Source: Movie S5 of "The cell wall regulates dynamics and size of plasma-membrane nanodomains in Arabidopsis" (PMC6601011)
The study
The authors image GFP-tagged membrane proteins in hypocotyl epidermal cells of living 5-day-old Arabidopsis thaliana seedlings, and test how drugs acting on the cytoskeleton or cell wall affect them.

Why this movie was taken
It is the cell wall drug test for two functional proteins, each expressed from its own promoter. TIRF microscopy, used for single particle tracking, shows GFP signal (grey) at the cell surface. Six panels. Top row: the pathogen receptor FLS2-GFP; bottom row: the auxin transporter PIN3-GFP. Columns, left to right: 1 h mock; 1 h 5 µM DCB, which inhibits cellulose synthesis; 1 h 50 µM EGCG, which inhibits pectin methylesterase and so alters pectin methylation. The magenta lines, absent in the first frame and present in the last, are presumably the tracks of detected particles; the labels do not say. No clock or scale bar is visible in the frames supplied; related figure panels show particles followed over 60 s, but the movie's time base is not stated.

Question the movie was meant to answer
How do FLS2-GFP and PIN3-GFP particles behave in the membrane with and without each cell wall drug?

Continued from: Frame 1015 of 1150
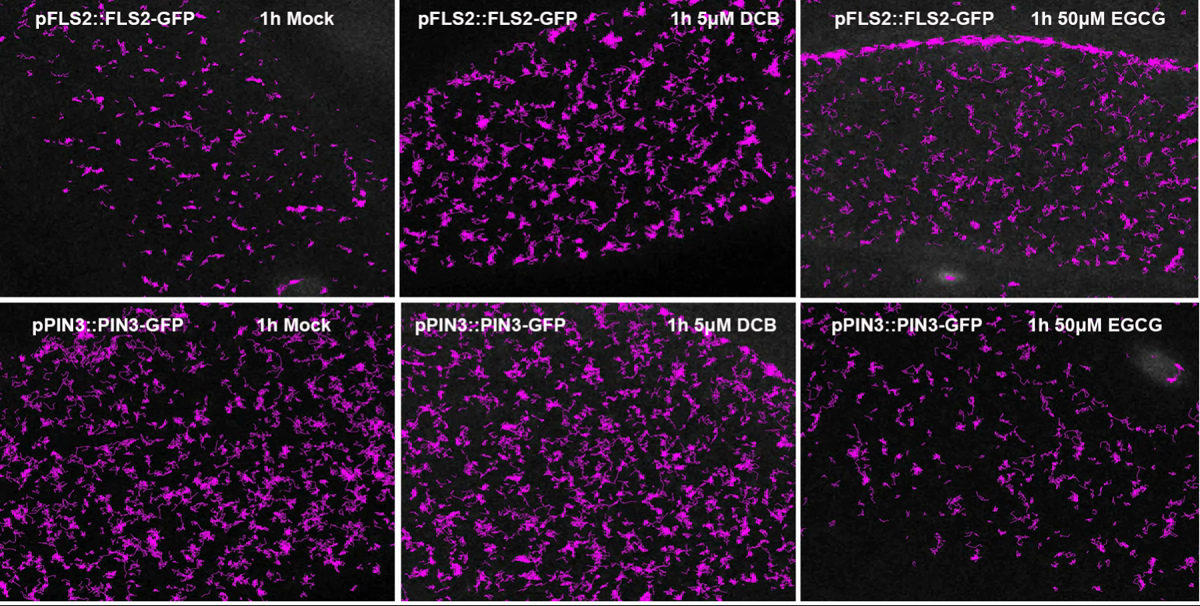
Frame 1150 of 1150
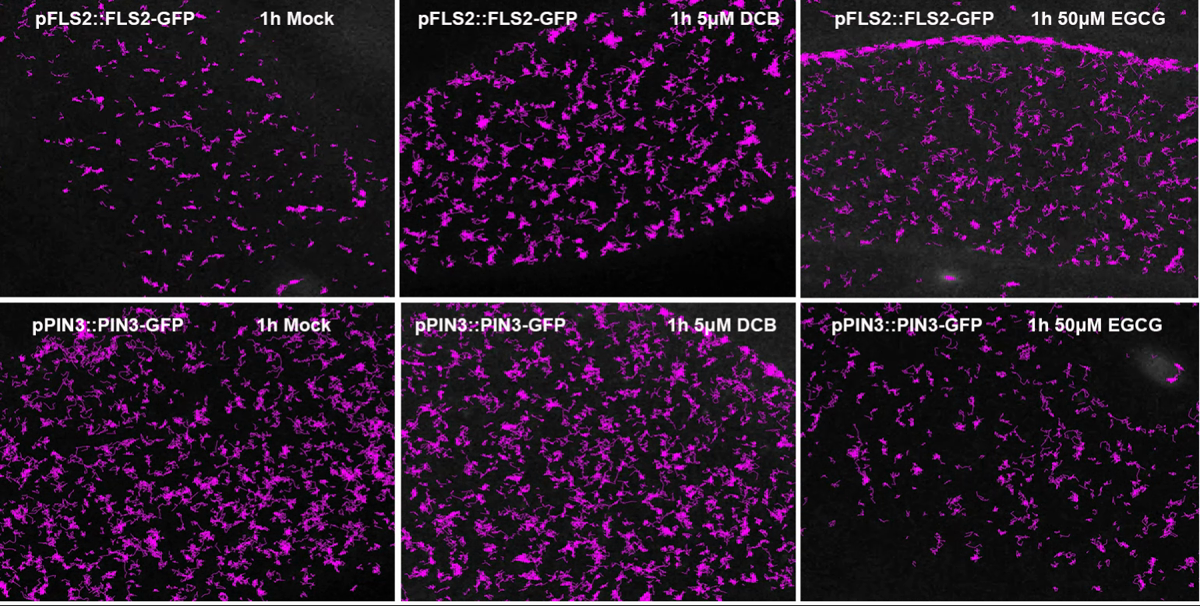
FLS2 and PIN3 end the movie mostly as they have been throughout, moving locally, with neither drug releasing them into long-range movement. In most cells almost every track keeps its shape, and additions are limited to a few short ones, such as beside the curved row of PIN3 tracks under EGCG. FLS2 under EGCG is the exception: it still gains short tracks across the membrane, about a tenth more track area, so traceable receptors remain there.

The compact body near the FLS2 EGCG cell's lower edge dims slightly while staying in place, which fits a bleaching structure with focus now steady. The oval body also fades a little.

Restraint without a drug, and wider wandering by PIN3 than by FLS2 in mock, are the clearest patterns. FLS2 tracks of equal age spread somewhat more under both DCB and EGCG than in mock, which hints at looser restraint, whereas PIN3 spreads alike in its three cells. One cell per condition, unequal brightness and the uncertain PIN3 mock and DCB labels leave this open, so the differences need measuring particle by particle across many cells.

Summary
FLS2, a single-pass flagellin receptor, and PIN3, a multi-pass auxin exporter, occupy small spots in a plasma membrane pressed by turgor against the cellulose and pectin wall. Earlier work suggests the wall restrains many such proteins [PMC3865442]. With no clock, timing here is by frame number.

At frame 1 both proteins populate the surface in every panel. By frame 73 their tracks are compact knots or short hooks, most compact for FLS2 in mock, while PIN3 wanders further. By frame 151 FLS2 leaves larger, more branched tracks under both drugs than in mock. Many older tracks then stop changing, probably because GFP bleaches and particles are lost to the software. Tracking revives abruptly when spots sharpen, in FLS2 under EGCG near frames 220 and 803 and in the PIN3 cell labelled mock near frame 337, most simply explained by focus shifts. A few particles make long runs: PIN3 labelled mock (367 to 383), FLS2 in mock (475 to 580) and PIN3 under EGCG (911 to 943). No cell shows a shared direction. Local movement fits slow diffusion, confinement by the wall or brief observation, which these frames cannot separate.

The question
The movie answers this partly. Without drug, FLS2 particles move almost entirely locally, and PIN3 tracks of equal age span about 30 percent more membrane. FLS2 tracks span about 15 percent more under DCB and 20 percent more under EGCG than in mock, which hints that both wall components restrain FLS2. PIN3 spreads alike in all three cells. However, the PIN3 cell labelled DCB is the recording that the paper's other movies show as untreated or mock, so the movie cannot test DCB on PIN3; the cell labelled mock here may be the treated one. The PIN3 and FLS2 comparison survives, because the recording shown elsewhere as mock gives the same spread. A review citing this study says that cell wall perturbation affects both proteins' diffusion and nanodomain organisation [PMC11754938]. Neither drug frees either protein into long-range movement. One cell per condition and unequal brightness leave the size of any drug effect open; displacement measurements per particle across many cells are needed.

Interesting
First, FLS2 in mock is the most confined, and both wall drugs bring it closer to PIN3. In the companion movie, salt and mannitol, given to plasmolyse the cells, widen FLS2 tracks by a similar amount. FLS2's large extracellular domain may interact with the wall more than PIN3's small exposed loops do. I am moderately sure of the difference and unsure of the cause. Tracking FLS2 without that domain would test it.

Second, one FLS2 particle in mock travels along a flank roughly six times farther than a typical knot is wide. It may be a vesicle just beneath the membrane or a cluster following a border. The run is clear, the identity a guess. An endosome marker and an actin drug would test it.

Third, under EGCG, FLS2 tracks line the cell's curved edge (from frame 31, nearly continuous by 295) and PIN3 tracks form a curved row (beginning by frame 73, gap closed by 943). Steeply curved membrane probably collects detections; enrichment at cell borders is possible. I am fairly sure of the rows, and cannot tie them to EGCG. A uniform membrane dye and mock cells imaged at their edges would separate these.

